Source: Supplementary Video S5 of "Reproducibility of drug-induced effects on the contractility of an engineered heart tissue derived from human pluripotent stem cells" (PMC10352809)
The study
The authors cast heart muscle cells, differentiated from human pluripotent stem cells, in a fibrin-based matrix between two deflectable microposts. They measure contraction by video and test how reproducible baseline function and drug responses are across casting batches and cell lines.

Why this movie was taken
It is part of the basic description of tissues made from the second cell source, in-house differentiated WTC-11 GCaMPf cardiomyocytes (about 1.1 million cells per tissue). One tissue, in culture medium, is filmed with the tissue-measuring system. The image is greyscale brightfield, a single panel; although the cells carry a calcium indicator, no fluorescence is shown. No drug or pacing is mentioned. Tissue age, frame interval and duration are not stated. Scale bar 1 mm.

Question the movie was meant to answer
What does a tissue made from this cell line look like between its posts, and does its shape or position change over time?

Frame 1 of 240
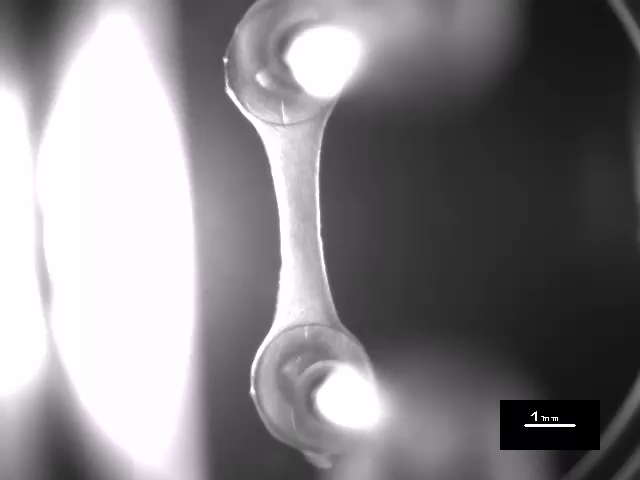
The heart muscle cells here have been built into a miniature strip of myocardium: about 1.1 million WTC-11 GCaMPf cardiomyocytes, cast in fibrin and anchored around two flexible posts. In such tissues generally, the cells and any accompanying stromal cells pull on the fibrin and remodel it, squeezing out fluid. Because the posts resist shortening, tension runs along the long axis and tends to align the cells. Each beat starts with an action potential that spreads through gap junctions; calcium enters and triggers further release from the sarcoplasmic reticulum, myosin pulls on actin, and the posts bend inward, then spring back as calcium is cleared. Post deflection therefore reports force.

This tissue is already well compacted. It forms a continuous band roughly 4 mm long between the post heads, narrows to about 0.7–0.8 mm at its waist, and flares where it wraps each post. The smooth, inward-curving edges fit a cohesive tissue under sustained tension, and no tear or detachment is evident along the band. Light scattered by the dense cells and matrix makes it bright; the calcium indicator is not being read. One frame cannot show whether the tissue beats or which phase it is in, so the test is whether the post heads approach each other and recoil, without drug or pacing mentioned.

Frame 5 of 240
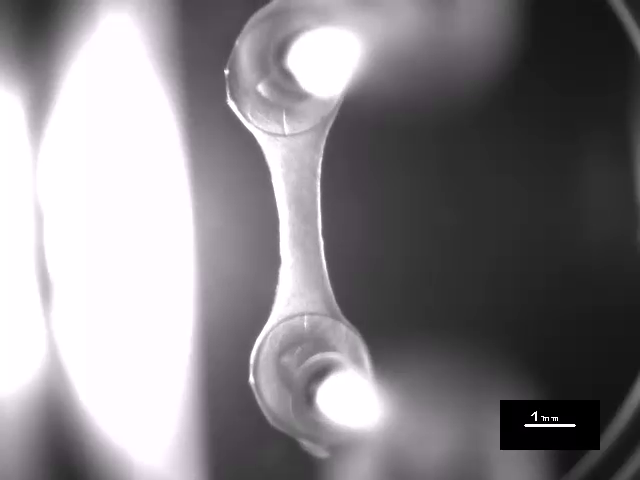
The tissue contracts, answering the question left open at the start: its cardiomyocytes shorten together and bend both posts inward. The span between the facing edges of the post heads falls from about 3.9 to 3.5 mm, roughly 10%. Most of this happens by the third frame, after which the tissue holds near its shortest length. Both heads travel about 0.2 mm toward each other while the bright spots beside them, probably the posts' fixed ends, barely move, so this is active shortening rather than drift.

Probably, calcium released in electrically coupled cells is driving cross-bridge cycling along the band. The bent posts work as springs, so the pause at shortest length marks peak force. The nearly equal pull at both ends shows only that the band loads two similar posts in series. In other human engineered heart tissues both posts moved in step even when excitation was started at one end [PMC8828044], so conduction cannot be read from the posts. The band stays intact and attached. Recoil has hardly begun, so a complete beat, as opposed to a sustained contraction, is still to be shown.

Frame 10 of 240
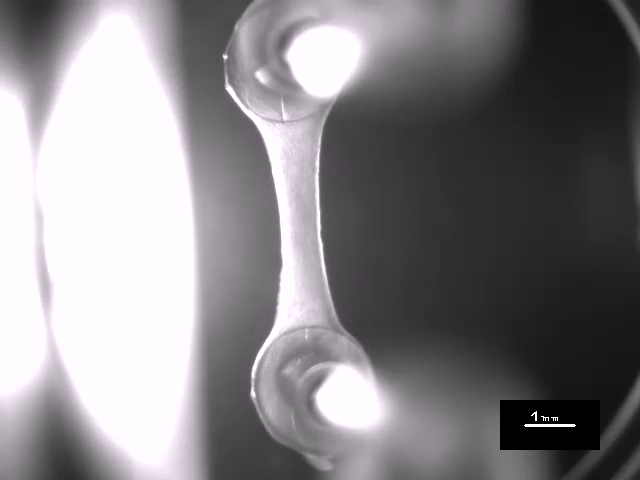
The tissue relaxes, so the shortening seen earlier was one phase of a twitch and not a lasting contracture. The span between the facing edges of the post heads returns from about 3.5 to 4.0 mm, at least the length it had at the start, with both heads swinging outward by a similar amount. Relaxation starts slowly, with little lengthening through frame 7, then speeds up over the next two frames and slows again by frame 10. It takes longer than the shortening, most of which was over by frame 3.

Probably, SERCA is pumping calcium back into the sarcoplasmic reticulum and the sodium–calcium exchanger is removing some from the cell. As calcium leaves troponin and cross-bridges detach, the elastic energy stored in the bent posts re-stretches the band. The slow start fits force still lingering while calcium falls. The band stays intact and attached. A second twitch is needed to show rhythmic beating.

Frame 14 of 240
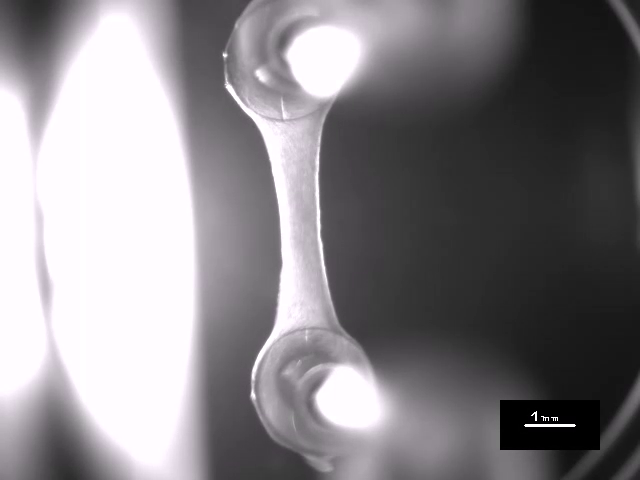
The tissue is now in diastole: its cardiomyocytes have finished relaxing and the band rests between beats. The span between the facing edges of the post heads gains about 0.05 mm after frame 10, from roughly 4.0 to just over 4.0 mm. The gain tapers off from frame to frame, as the tail of relaxation should, with no new shortening through frame 14.

This length is probably set by a passive balance. The posts' remaining elastic pull is matched by tension in the compacted matrix, the sarcomeres' titin and any stromal cells, with few cross-bridges still cycling. Calcium is presumably low and the stores are refilling, while any pacemaker-like cells may be drifting toward threshold.

Because the resting span exceeds the 3.9 mm at frame 1, the movie probably opened with shortening already under way. Measured from this resting length, the full twitch is nearly 0.6 mm, about 14%. A second beat has yet to appear.

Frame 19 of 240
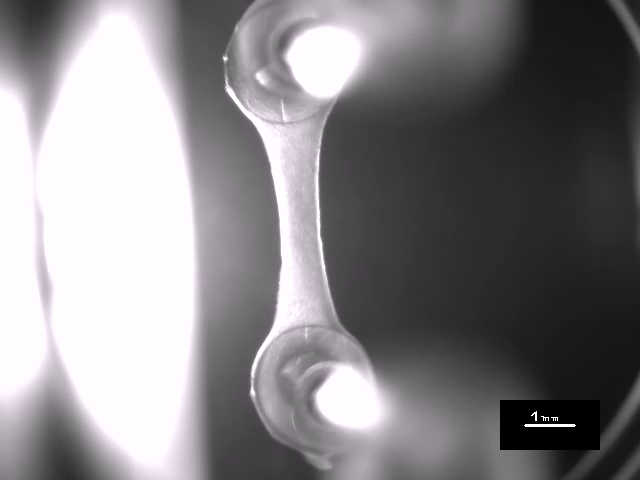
The tissue ends its rest and appears to begin a second contraction. The diastolic span holds at about 4.0 mm through frame 18. By frame 19 both post heads have moved inward, shortening the span by roughly 0.1 mm to about 3.9 mm. The movement is small but exceeds the jitter of the resting frames, and it comes from both ends at once, which fits force developing in the band rather than drift of the whole tissue.

With no pacing mentioned, spontaneously depolarising cardiomyocytes have probably reached threshold and excited their neighbours through gap junctions. The first cross-bridges would then be pulling against the posts as calcium rises.

The span now matches frame 1, supporting the idea that the movie opened early in a contraction. If so, one cycle takes about 18 frames, with rest filling nearly half. Full shortening must follow to confirm a second twitch, and further beats to show a regular rhythm.

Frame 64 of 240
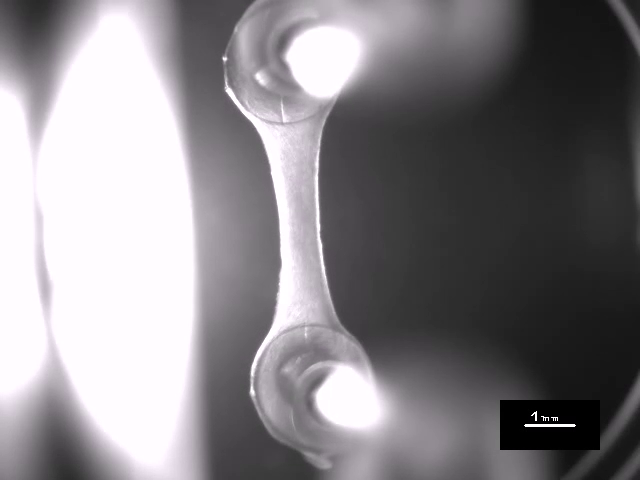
The tissue has settled into repetitive beating: its cardiomyocytes complete three more full twitches, with the same amplitude and time course as the first. The contraction that began at frame 19 reaches about 3.5 mm between the post heads at frame 23, and the next two peak at frames 41 and 59. Between them the band re-lengthens to just over 4.0 mm and rests for seven or eight frames. In the latest beat it rests through frame 55, makes most of its shortening within two frames, and has recovered only about a quarter of it by frame 62. By frame 64 it has mostly recoiled and relaxation is nearing its end.

Successive contractions start 18.0 to 18.5 frames apart, an interval that probably reflects a stable spontaneous pacemaker. During shortening, material all along the band moves toward its centre and no segment is visibly stretched, so at this frame rate the cells act together over the whole length.

Shortening is again about 14%, and the band returns to the same resting length, still intact and attached. This suggests that calcium release and removal stay balanced from beat to beat, without obvious fatigue or developing contracture. The rate in beats per minute remains unknown.

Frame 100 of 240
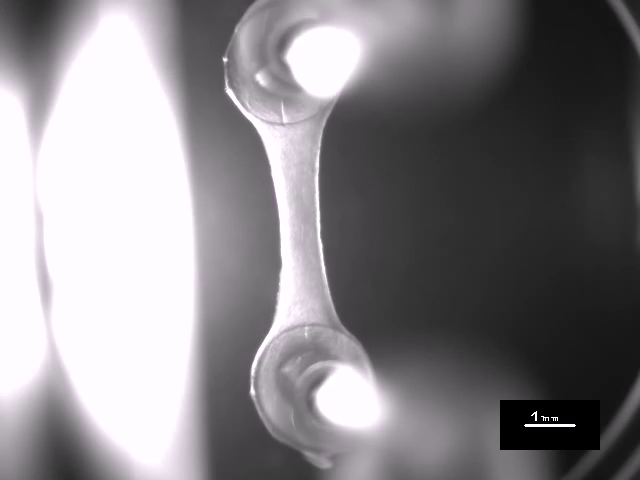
The tissue keeps a steady beat, and its mechanical state has not visibly changed. The cardiomyocytes complete two twitches here, reaching about 3.5 mm between the post heads at frames 77 and 95, with a full return to just over 4.0 mm between them. In the second, they rest through frame 91, make roughly three quarters of their shortening by frame 93 and are shortest at frame 95. At frame 98 the band is still near 3.6 mm, and by frame 100 it has mostly recoiled. These contractions start about 18.2 and 18.0 frames after the ones before them.

Shortening remains about 14%, with both posts bending similarly, so there is no sign here of fatigue, a shifted resting length, remodelling or slipping. Calcium release and reuptake are therefore probably matched from beat to beat. Timing this regular fits one dominant spontaneous pacemaker region in a well-coupled tissue, but unmentioned electrical pacing would look the same.

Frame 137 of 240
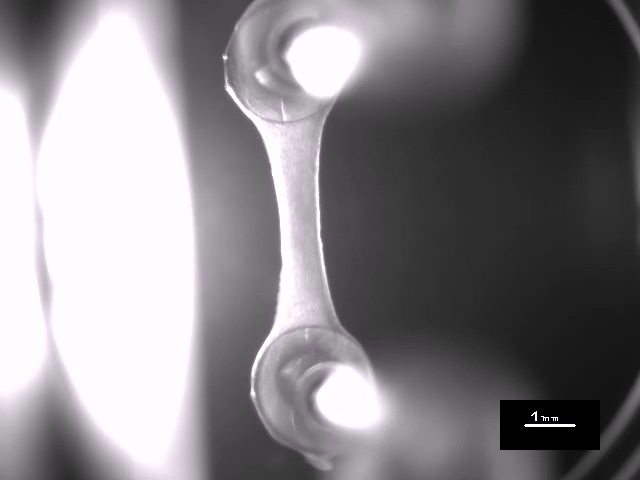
The tissue goes on beating with no visible change in its contractile state. Its cardiomyocytes complete two more twitches, shortest at frames 113 and 132, about 3.5 mm between the post heads. After the first they finish relaxing around frame 121 and rest at just over 4.0 mm until frame 127. They begin to pull at frame 128 (about 3.95 mm) and reach about 3.55 mm by frame 130. The band is still near 3.5 mm at frame 133, then re-lengthens to about 3.7 mm at frame 135 and nearly 4.0 mm at frame 137.

Shortening is again about 14%, fast on the way in and slower to release, so force generation and calcium removal probably remain balanced without fatigue or rising resting tension. These contractions start 18.1 and 18.2 frames after their predecessors. Across all beats so far the interval has varied by only about half a frame, roughly 3% of a cycle.

The waist, smooth margins and attachments also look unchanged at rest, which argues against slippage. Slow compaction could still be happening, but over times much longer than these beats.

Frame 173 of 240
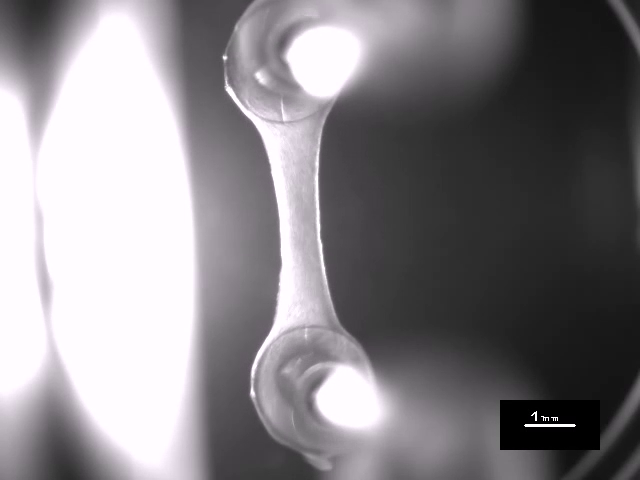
The tissue continues its regular beat, and its contractile state is unchanged. Its cardiomyocytes complete two more twitches, shortest at frames 150 and 168, and are again late in relaxation, with just under 4.0 mm between the post heads. In the latest beat the band rests at just over 4.0 mm, begins to pull near frame 164, and reaches about 3.5 mm by frame 166. It stays near that length through frame 169, lengthens to nearly 3.7 mm by frame 171, then recoils quickly by frame 173.

These contractions start 18.1 and 17.9 frames after the ones before them, and the average since the start is about 18.1, with no trend in rate. In spontaneously active cardiomyocytes generally, membrane pacemaker currents and sarcoplasmic calcium release can set such a rhythm, but the movie cannot distinguish these from pacing.

Shortening of about 14% and unchanged margins and attachments suggest that calcium cycling stays balanced, and that any compaction is too slow to show here.

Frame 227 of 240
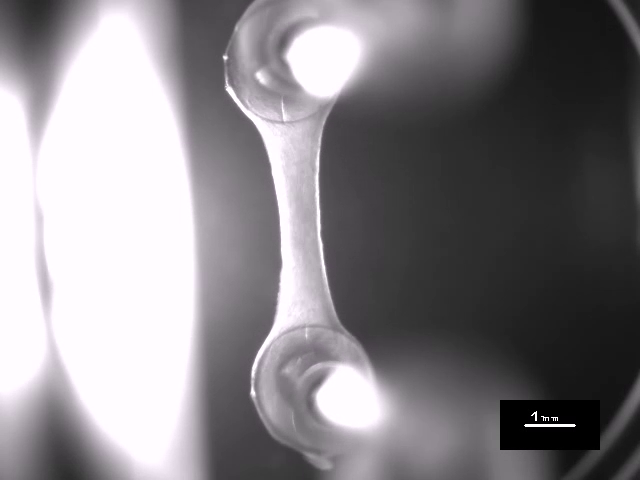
The tissue keeps beating without a visible change in its contractile state. Its cardiomyocytes complete three more twitches, shortest at frames 186, 204 and 222, each about 3.5 mm between the post heads, and are again late in relaxation at just under 4.0 mm. In the latest beat the band rests at just over 4.0 mm through frame 217, has only begun to shorten at frame 218, then pulls both heads inward to just under 3.6 mm by frame 220 and its shortest at frame 222. It lengthens slowly to frame 225 and quickly to frame 227.

These contractions start 18.0 to 18.1 frames apart, the same interval as before. With shortening again about 14%, calcium release and removal are probably balanced, whether a spontaneous pacemaker or pacing sets the rhythm.

The tissue therefore changes shape with each twitch, while its resting length, waist, margins and post attachments persist. Remodelling on the scale of hours or days remains untested.

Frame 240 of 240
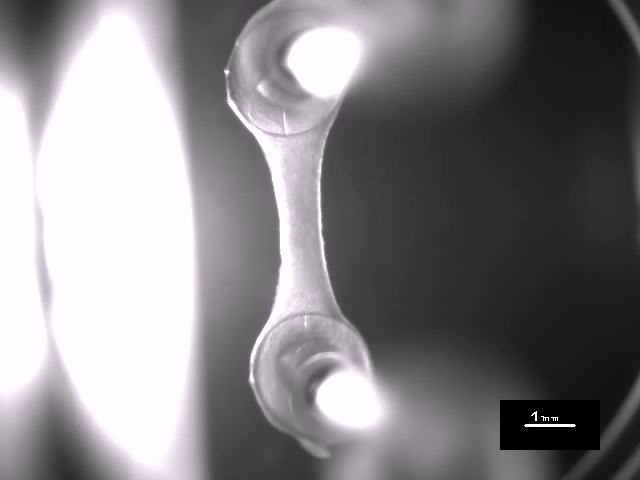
The tissue rests, then begins one more twitch, and the movie ends with it at or very near peak contraction. The cardiomyocytes stay relaxed at just over 4.0 mm between the post heads until a slight first shortening at frame 236. By frame 238 they have pulled this span to about 3.6 mm, and by frame 240 to about 3.5 mm, again shortening by about 14% from both ends. The middle of the band is about 4–5% wider than at rest, as expected for a nearly incompressible tissue that thickens as it shortens; the same widening came and went with every earlier beat.

This contraction starts 18.2 frames after the last, so the rhythm holds. Calcium has probably already peaked, since in heart muscle generally it peaks before force; this last relaxation is not recorded.

Across thirteen relaxing beats and this fourteenth contraction, the tissue changes length reversibly yet keeps its resting length, attachments and location. That fits stable excitation–contraction coupling, though calcium and the pacemaker were not observed directly.

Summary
This strip of engineered myocardium works against two elastic springs. Its cardiomyocytes shorten together and bend the posts inward; as they relax, the posts' stored elastic energy re-stretches the band. Probably each beat follows calcium release, cross-bridge cycling and calcium reuptake, none of which is seen directly.

The movie opens just after shortening begins. The span between the facing edges of the post heads reaches about 3.5 mm by frame 4, mostly recoils by frame 10 and rests at just over 4.0 mm by frame 14. Thirteen contractions are followed by relaxation, and a fourteenth is near its peak at frame 240. They start about 18.1 frames apart (17.9 to 18.5). Each shortens the span by about 14%, and peak shortening differs between beats by only about 1%. Relaxation takes about 3.9 frames and contraction about 2.4 (between 10 and 90% of the change).

The posts move equally at both ends, but that does not show how activation spreads: in other engineered heart tissues both posts moved in step even when excitation started at one end [PMC8828044]. More telling, material along the whole band moves toward its centre during each contraction, with no segment visibly stretched. A conduction delay shorter than a frame could still be hidden.

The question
The movie answers this clearly for a single tissue on the recorded timescale. The tissue is a continuous, compacted band with a waist just under 0.8 mm wide and smooth concave margins, flaring where it wraps both posts (frames 1 and 14). Its shape changes reversibly with each beat: frame 14 shows rest, frame 240 near-peak shortening, and frames 64 and 173 late relaxation. Both attachments move inward about 0.3 mm and return, while the resting length stays constant to within about 0.01 mm, so no lasting drift or slippage is visible. The movie cannot show slow remodelling, variation between tissues, calcium, absolute rate or calibrated force. The frames do not themselves confirm the cell line.

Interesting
First, the rhythm is very regular: the interval varies by less than 1% (standard deviation). In the paper's companion tissue from the other cell source, the few recorded intervals vary by about 2%. Regularity could mean one dominant spontaneous pacemaker region or unmentioned pacing; the regularity is well supported, its cause uncertain. Pacing records, fast calcium or voltage imaging and ivabradine, which is used to slow spontaneous beating in such tissues [PMC8828044], would help separate these.

Second, the tissue stays within 10% of peak shortening for about three frames before recoiling quickly. Slow calcium removal, a long action potential or slow cross-bridge detachment could explain this. The plateau is clear, its mechanism a guess. A companion movie shows regular calcium signals in GCaMP6f tissue. Recording that signal together with post deflection, then changing SERCA or myosin activity, could test it, allowing for the indicator's own delay and calcium buffering.

Third, the middle of the band widens by about 4–6% in every beat. It also shortens less, about 11%, than the tissue beside the post heads, roughly 16–18%. That widening is close to what a constant-volume tissue needs if it thickens equally in depth. The widening is well supported; the uneven shortening is less certain, because tracking is weaker near the heads and depth is unseen. The narrow waist may shorten less because the same force falls on a smaller cross-section, or because it is stiffer. Two-axis imaging with surface strain tracking could test this.

